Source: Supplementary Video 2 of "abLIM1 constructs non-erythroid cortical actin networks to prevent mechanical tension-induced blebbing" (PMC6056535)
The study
The authors examine abLIM1, a protein of the cell cortex (the actin-rich layer under the plasma membrane) in non-erythroid cells. They deplete it by RNAi in cultured human cells and study the cortex, cell spreading and migration.

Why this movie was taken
It is a close view of the surface of one abLIM1-depleted cell during spreading. RPE1 cells stably expressing GFP-F (plasma membrane, green) and RFP-Utrch (F-actin, red; overlap looks yellow) were transfected for 48 h with the siRNA abL1-i1 against abLIM1, re-plated sparsely (10% confluency), and imaged after 4 h of culture on a spinning disc confocal microscope. One merged two-colour panel, with no control cell shown. Frames are 10 s apart; the printed clock runs from 0 to 600 sec. There is a white scale bar at lower left in the first frame; its length is not stated in the text available.

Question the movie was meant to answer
How do the plasma membrane and F-actin behave at the cell surface over time, and how do their changes relate to each other?

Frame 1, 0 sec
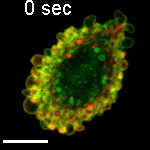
The cell surface here is a fluid plasma membrane, reported by GFP-F, tethered to a thin contractile cortex of actin filaments, reported by RFP-Utrch. Normally the cortex, pulled by myosin II and pinned to the membrane by linker proteins, resists cytoplasmic pressure and lets a re-plated cell flatten behind thin, actin-driven protrusions. Where cortex tears or detaches, pressure can push membrane out as a bleb; in other cells, actin then reassembles beneath it and myosin pulls it back. The movie asks how membrane and actin follow each other when abLIM1 is depleted.

Four hours after plating, this RPE1 cell is still compact and covered in rounded blebs around nearly its whole edge, with no broad lamellipodium, so its cortex is probably failing to hold the membrane at many sites. The blebs differ in actin content: several near one end have membrane rims with little F-actin, others carry a thin actin lining around a dark lumen, and some small ones are packed with F-actin. These may be expanding, re-coated and retracting stages, but a single frame cannot order them. GFP-F also marks internal bodies, probably endocytic vesicles. Without a control cell here, the blebbing cannot be attributed to abLIM1 loss from this movie alone.

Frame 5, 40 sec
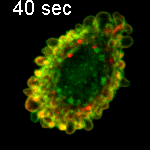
The membrane moves first and F-actin follows, so the bleb stages seen at the start can now be put in order. New blebs break out at several separate sites: a large one at the actin-poor end within 10 s, others on both flanks and the opposite end by 20-30 s, and one at 40 s beside an older, actin-lined bleb. Each reaches most of its size within about one frame while its GFP-F rim carries little RFP-Utrch, which fits pressure-driven inflation rather than pushing by actin polymerization.

The blebs born by 20 s have gained a thin F-actin rim by 40 s, so filaments probably assemble under the bare membrane within 10-30 s. Older, actin-rich blebs on one flank shrink more slowly as their F-actin signal becomes denser, probably through myosin II contraction, though myosin is not labelled. This rebuilding suggests that cortex assembly still works here, while retention of membrane against pressure keeps failing locally. The cell body does not spread.

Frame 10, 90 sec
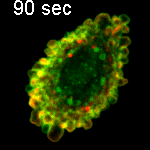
The cell keeps cycling membrane through blebs, and one large bleb at the end opposite the actin-poor one now shows the handover clearly. By 60 s the GFP-F membrane there lifts slightly between older blebs. By 70 s it has ballooned to full length with almost no RFP-Utrch, a thin F-actin rim lines it at 80 s and a stronger one at 90 s, and it grows no longer. Inflation was therefore essentially over before a coat could be seen. Local pressure release, limited membrane supply or a still sparse cortex may have ended it; the visible coat could have stalled only whatever growth remained.

The neighbouring bleb born at 40 s kept growing until about 50-60 s, so expansion is not always over within one frame. The older actin-lined bleb beside it shrinks over the whole interval as its F-actin condenses, so retraction is the slow phase.

Several new actin-poor blebs open next to existing ones, including two in succession along one flank and another beside the large bleb at 90 s. Contraction may tear adjacent cortex or squeeze cytoplasm into weak spots, but chance neighbours on so crowded an edge are also possible. Retraction and new blebbing roughly balance, and the cell gains no spread area.

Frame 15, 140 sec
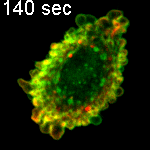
The cell rebuilds cortex quickly inside new blebs, but pulling them back is delayed. On one flank, the small actin-poor bleb present at 90 s shoots out into a tapered finger by 100 s, gains an F-actin rim by about 110 s, then stays extended through 140 s. An actin coat is therefore not enough for immediate retraction; myosin may still have to accumulate, or the coat may need to thicken. Surrounding cortex may have confined its base and produced its unusual shape.

The large bleb coated by 90 s has shortened only modestly, while an older ring-like bleb nearby collapses into a compact, actin-rich patch by about 120 s, again making retraction the slow phase.

New actin-poor blebs keep opening. At the actin-poor end, a large one balloons at 110 s directly beside an older bleb that has condensed around its F-actin. Another inflates farther along at 130 s and a second appears directly beside it at 140 s, while single blebs balloon on the opposite flank at 130 and 140 s. The paired blebs suggest that detachment can spread sideways, though independent failure of neighbouring weak cortex remains possible.

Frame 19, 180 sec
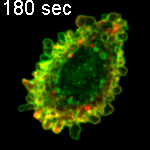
The cell is now completing the delayed retraction while new detachments keep replacing the blebs it removes. The large bleb at one end, apparently the one that ballooned at 70 s, shrinks into a compact bump between 140 and 180 s as F-actin condenses, especially at its tip. The tapered finger also begins to shorten, with F-actin gathering at its tip. In both, retraction accompanies a denser actin coat, which fits contraction needing more than a first thin rim; myosin II remains a guess.

The paired blebs opened at 130-140 s gain F-actin rims but have barely shrunk.

New actin-poor membrane bulges out beside a coated bleb at 160 s, and at two other sites by 170 s. One emerges from a flank of dense F-actin, so an actin-rich cortex can still fail, perhaps because contraction tears it or its membrane links are weak. By 180 s smaller blebs flank it on both sides, strengthening the case for local spread. Another bleb thins into a tube between 160 and 170 s despite little F-actin.

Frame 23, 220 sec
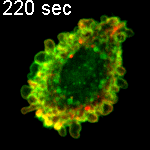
The cell now holds retracted cortex and membrane together in compact bumps. At the end where the large bleb collapsed, these bumps are dense in both RFP-Utrch and GFP-F from 190 to 220 s, and by 220 s a ragged membrane fringe extends beyond the dense F-actin. The extra brightness at 220 s is mostly shared by the whole frame, so it is not evidence of a sudden local gathering. The contracting cortex probably crumples the membrane into folds, which could store surface for later blebs; small local detachments could also make the fringe.

New detachments continue. One bleb inflates by 190 s, and actin-poor membrane lifts just beside it at 210 s, growing into another bleb by 220 s, again consistent with sideways spread. Two others open by 200 s, one beside the retracting tapered finger and one against a dense bump, and both acquire a thin F-actin rim by 220 s.

The thin tube gains a clear actin coat yet shortens only slightly, while the tapered finger shrinks to an actin-rich stub. Recoating and retraction thus remain separate steps.

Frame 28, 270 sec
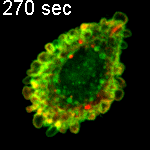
The cell now re-blebs from the same places it has just retracted, as expected if a collapsed bleb leaves behind spare membrane, a weak cortex, or both. At the end with crumpled, actin-dense bumps, an actin-poor bleb reaches nearly full size by 230 s where the GFP-F fringe lay, and the bump behind it becomes smaller. A second opens beside another dense bump at 260 s and lengthens into a finger by 270 s. Folded membrane could supply their surface, while the contracted cortex may tear or raise local pressure; membrane flowing in from elsewhere could also contribute.

The first of these blebs gains a thin F-actin rim by about 240-250 s but has hardly shrunk by 270 s. The coated tube nearby, by contrast, now shortens to an actin-rich stub, completing its delayed retraction.

At the opposite end, ragged membrane beside a dense F-actin bundle balloons by 240 s and acquires only a patchy actin rim by 270 s, so recoating speed probably varies locally.

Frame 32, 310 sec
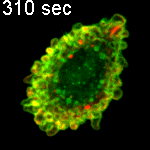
The cell now shows the clearest case of membrane peeling off beside a contracting bleb. On one flank, an actin-rich stub draws in by 290 s as bare membrane lifts beside it. By 300 s two actin-poor, pointed blebs flank the stub, which stays dense in F-actin and GFP-F. Contraction may strain the neighbouring attachments or squeeze cytoplasm past them, while the stub's dense cortex resists inflation. Weak cortex already present on both sides would give the same pattern.

Nearby, the bleb that ballooned at 230 s only now starts to shrink, from about 300-310 s, with F-actin thickening at its outer edge. Its thin coat preceded contraction by roughly 60 s. Actin-poor membrane also opens beside it at 280 s.

Elsewhere, a bleb emerges beside an actin-rich bump at 280 s, lengthens into a bent tube by 290 s, and gains a thin F-actin rim by 300-310 s. Several older blebs condense into compact bumps, so detachment and retraction still roughly balance, without visible spreading.

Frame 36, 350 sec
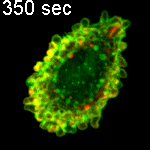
The cell keeps losing membrane attachment in the gaps between contracting blebs, now several times in succession at one end. There, actin-poor membrane lifts beside a dense bump at 320 s and balloons by 330 s. A second bleb opens at 340 s against an actin-lined bleb that is shrinking and condensing, and a third, lobed one fills the gap between them at 350 s. The first two have F-actin rims by 350 s, while the third is still nearly bare. This fits contraction straining nearby attachments, though local weakness or shared pressure could also explain the order.

On one flank, the paired pointed blebs gain actin rims yet stay extended, while the stub between them remains dense in both markers. At the opposite end, a finger reaches most of its length by 320 s but carries only faint F-actin at 350 s, so recoating there is slower than the usual 10-30 s. A large bleb on the other flank meanwhile condenses into an actin-rich bump.

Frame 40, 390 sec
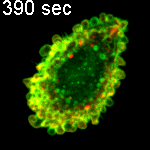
The cell finishes the slow retraction of the paired pointed blebs while membrane detaches elsewhere. Those blebs opened by 300 sec, kept their F-actin coats for tens of seconds, and shorten from about 360 sec until, by 390 sec, they merge with the stub into one patch dense in both markers. Their full cycle thus takes roughly 90 s, most of it after inflation. The slowly recoated finger now carries a clearer F-actin rim and shortens too, so its cortex was delayed rather than missing.

Two large actin-poor blebs balloon between 360 and 370 sec at well-separated sites, one against dense bumps that stay compact. Both have thin F-actin rims by 390 sec. A shared pressure rise could explain the timing, but so could chance. Inside one, a smaller F-actin-bearing ring appears by 380 sec, perhaps a fold or an overlapping second bleb.

At 390 sec, two fresh blebs sit directly beside coated ones, again compatible with sideways detachment.

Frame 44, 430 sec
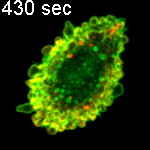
The cell again throws out new blebs beside collapsed ones, and one bleb now inflates in two steps. On the flank where the paired pointed blebs merged, a large actin-poor bleb balloons by 400 sec between an actin-rich spike and another, compact bump of collapsed bleb; the merged patch lies on the spike's far side and does not reopen. The new bleb gains an F-actin rim by about 420 sec. Farther along this flank, a round bleb opens at 410 sec beside a stretch of edge carrying short, thin GFP-F spikes, probably retraction fibres, fine filopodia or membrane folds. By 420 sec a narrower nipple has pushed from its tip, while the whole rim is still nearly free of F-actin. A visible new cortex therefore did not confine its sides; a second, smaller detachment or uneven membrane supply could shape it. By 430 sec it has only a thin actin rim.

Against other dense bumps, a finger shoots out by 420 sec and a large bleb by 430 sec, both actin-poor at first. Meanwhile, the bleb containing the inner ring crumples into an actin-rich mass, and several opposite-flank blebs shrink. The blebs newly opened at 390 sec are recoated but mostly still extended.

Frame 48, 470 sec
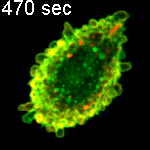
The cell again loses membrane in the gap between two contracting blebs, this time with the steps visible in order. At one end, the finger from 420 sec gains an F-actin rim by about 440-450 sec and narrows at a waist by 470 sec, while its loosely actin-lined neighbour condenses into a compact ball. Bare membrane lifts between them at 460 sec and extends into a lobe by 470 sec, still with little RFP-Utrch. Contraction of the neighbours may strain the attachments there or drive cytoplasm into the gap, though pre-existing weakness is equally possible. The waist suggests uneven contraction along the finger's new cortex.

On one flank, a bleb opens at 440 sec beside one collapsing into a dense patch. At the opposite end, the ragged fringe by the F-actin bundle balloons again by 450 sec and is coated by 470 sec, somewhat faster than the bleb that opened there by 240 sec. This shows that the site fails repeatedly, whether because folded membrane is at hand or because its cortex stays weak. A finger on the other flank is coated within about 10 s, whereas the nippled bleb, only thinly coated since about 430 sec, barely shortens.

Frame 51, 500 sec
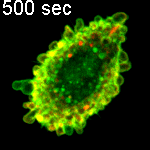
The cell detaches a large area of membrane from cortex that stays in place. On the same flank as the nippled bleb, farther toward the end with the waisted finger and where earlier blebs had collapsed into dense patches, a two-lobed bleb appears between 490 and 500 sec with almost no RFP-Utrch in its rim, while dense F-actin remains across its base. Broken membrane-cortex links probably explain this better than a wide cortical tear, though small gaps could be missed. Its waist forms without a visible actin coat, so uneven membrane release or supply, or two blebs opening side by side, probably shapes it rather than new cortex.

The bare lobe at one end gains an F-actin rim by 490 sec, while the waisted finger beside it shortens into two actin-rich beads, supporting contraction of its new coat. Nearby, a bleb opens by 480 sec and is coated by 490 sec, then another, actin-poor, fills the gap between it and an older coated bleb by 500 sec, again fitting sideways detachment.

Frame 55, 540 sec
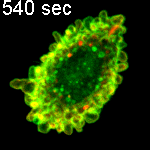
The cell now builds a new cortex under the two-lobed bleb that detached by 500 sec, while the dense layer left behind at its base fades. Both lobes gain F-actin together, faintly at 510 sec and clearly by about 520 sec, and both are well lined by 540 sec, so the coat assembles over the whole bared membrane rather than spreading from one lobe. Over the same period the dense F-actin strip across the base dims by about a fifth. GFP-F dims there too, though less, so the old patch is probably disassembling and its crumpled membrane unfolding; a shift out of focus is possible. The bleb remains fully extended, so recoating again precedes contraction.

At one end, a ragged GFP-F fringe beside a dense bump balloons by 530 sec and gains a thin actin rim by 540 sec, compatible with use of folded membrane or with cortex that stays weak there. Bare membrane then lifts between this bleb and the shortening, coated finger next to it. Nearby, the two actin-rich beads condense into one dense patch as membrane balloons beside them by 520 sec, again pairing contraction with adjacent detachment.

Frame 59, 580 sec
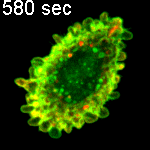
The cell now starts to pull in the two-lobed bleb that detached by 500 sec, and the outer lobe leads although both lobes were coated at about the same time. Its tip begins to draw back from about 550-560 sec, and its F-actin becomes much denser by 580 sec, while the inner lobe narrows more modestly. Contraction thus lags recoating by roughly 30-40 s, and goes furthest where F-actin accumulates most. Myosin or filament density probably has to build up, though neither cause is tested here.

Just along the edge, an actin-lined bleb condenses into a dense patch. Bare membrane lifts in the gap between it and an existing dense patch at 560 sec, then shoots out by 570 sec, again pairing contraction with neighbouring detachment. Beside the F-actin bundle, another bleb lifts at 560 sec and inflates by 570 sec as the coated bleb on the bundle's other side condenses. Both new blebs gain thin actin rims by 580 sec.

A large bleb balloons between 570 and 580 sec with almost no F-actin, so the cycle continues without visible spreading.

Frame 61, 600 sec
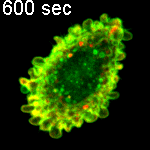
The cell ends the movie still cycling, and fresh membrane now detaches from the side of the contracting two-lobed bleb. Its outer lobe shortens further from 580 to 600 sec and grows denser in RFP-Utrch. Between 590 and 600 sec a round, almost actin-free bleb appears in the angle beneath it. Contraction may have strained nearby attachments or squeezed cytoplasm past them, though the new bleb could also have opened at an independent weak spot.

The large bleb that was bare at 580 sec gains a patchy F-actin rim by 590 sec and a clearer one by 600 sec without shrinking. Beside the dense F-actin bundle, a rounded GFP-F outline enlarges across the bundle's inner part, probably a bleb on the cell's upper or lower surface.

Across 600 sec, membrane detaches first, F-actin recoats it within tens of seconds, and slower retraction follows. The cell can still assemble F-actin under bare membrane, so the recurrent failure probably lies in how strongly membrane and cortex are attached or in the cortex's resistance to tearing, neither of which the two markers report. This movie alone cannot link that failure to abLIM1.

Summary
The cell surface couples a fluid membrane (GFP-F) to an actin cortex (RFP-Utrch) that should hold it against cytoplasmic pressure. In this cell that hold keeps failing locally. About 85 blebs open around the edge in 600 sec, at a fairly steady rate. A typical bleb reaches over 90% of its extension within one 10 s frame, with almost no F-actin in its rim. F-actin returns to about half the cell-wide level, relative to membrane, by 10 s and nearly all of it by 30 s. Retraction is slower: most blebs have lost a fifth of their height by about 60 s and half by about 90 s, often ending as a compact patch dense in both markers. One large bleb balloons by 70 sec, is coated by 80-90 sec and collapses by 180 sec. Paired blebs opened by 300 sec merge into a dense patch by 390 sec. A two-lobed bleb lifts by 500 sec, leaves dense F-actin at its base, is recoated by 520-540 sec, and its outer lobe shortens through 600 sec. Myosin II probably drives retraction, but it is not labelled. New blebs replace the lost ones, so the cell's outline area stays constant within about 3% and it builds no broad lamellipodium.

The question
The membrane leads outward, F-actin follows, and the two then move inward together as the coat thickens. Frames at 60-90, 140-180, 290-390 and 490-600 sec show this, so the movie answers the descriptive question clearly for this cell, within its 10 s sampling. The timing resembles blebs in other cells, where expansion stops after 10-30 s and retraction takes 1-2 min (PMC4632591), so the bleb cycle itself looks ordinary; what stands out is how constantly it is triggered. The cause is answered only partly. Dense F-actin left at the base at 500 sec favours membrane detachment there, but small cortical tears cannot be excluded and are hard to image in any cell (PMC3989058), and pressure and myosin were not measured. This movie has no control cell. In the paper's companion spreading movie, a control cell flattens with a smooth, thin margin and shows no obvious blebs at about 4 h, while an abLIM1-depleted cell blebs yet still flattens for a time. That supports a link between depletion and blebbing, but one cell of each kind cannot establish it, nor show that the compact shape here is due to abLIM1 loss.

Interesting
First, an F-actin coat precedes shortening, by about 45 s in the typical bleb (roughly 60 s for the bleb from 230 sec, 30-40 s for the two-lobed bleb). Myosin recruitment or filament density may set the delay. The delay is fairly certain, its cause is not. Labelled myosin light chain, with acute ROCK or formin inhibition, would separate these.

Second, inflation usually ends while the rim still has little visible F-actin (the bleb at 70 sec). In other cells a new cortex has been proposed to stall growth (PMC3989058). Here pressure release, membrane supply or actin too sparse to see could do so instead. Confidence is moderate, because 10 s frames may miss the last growth. Faster imaging with a sensitive linker marker such as ezrin would test it.

Third, new blebs are often seen beside contracting ones (300, 460-470, 560-570 sec) and where earlier blebs collapsed (230, 530 sec), but the movie does not show that either causes them. Neighbours retract no more before a bleb than beside equally retracted sites that stay quiet, and bleb sites carry no more F-actin or GFP-F at the edge than those sites. Confidence in contraction-driven spread or stored membrane is therefore low. Triggering one bleb's contraction locally, and photobleaching the folded membrane, would test them directly.

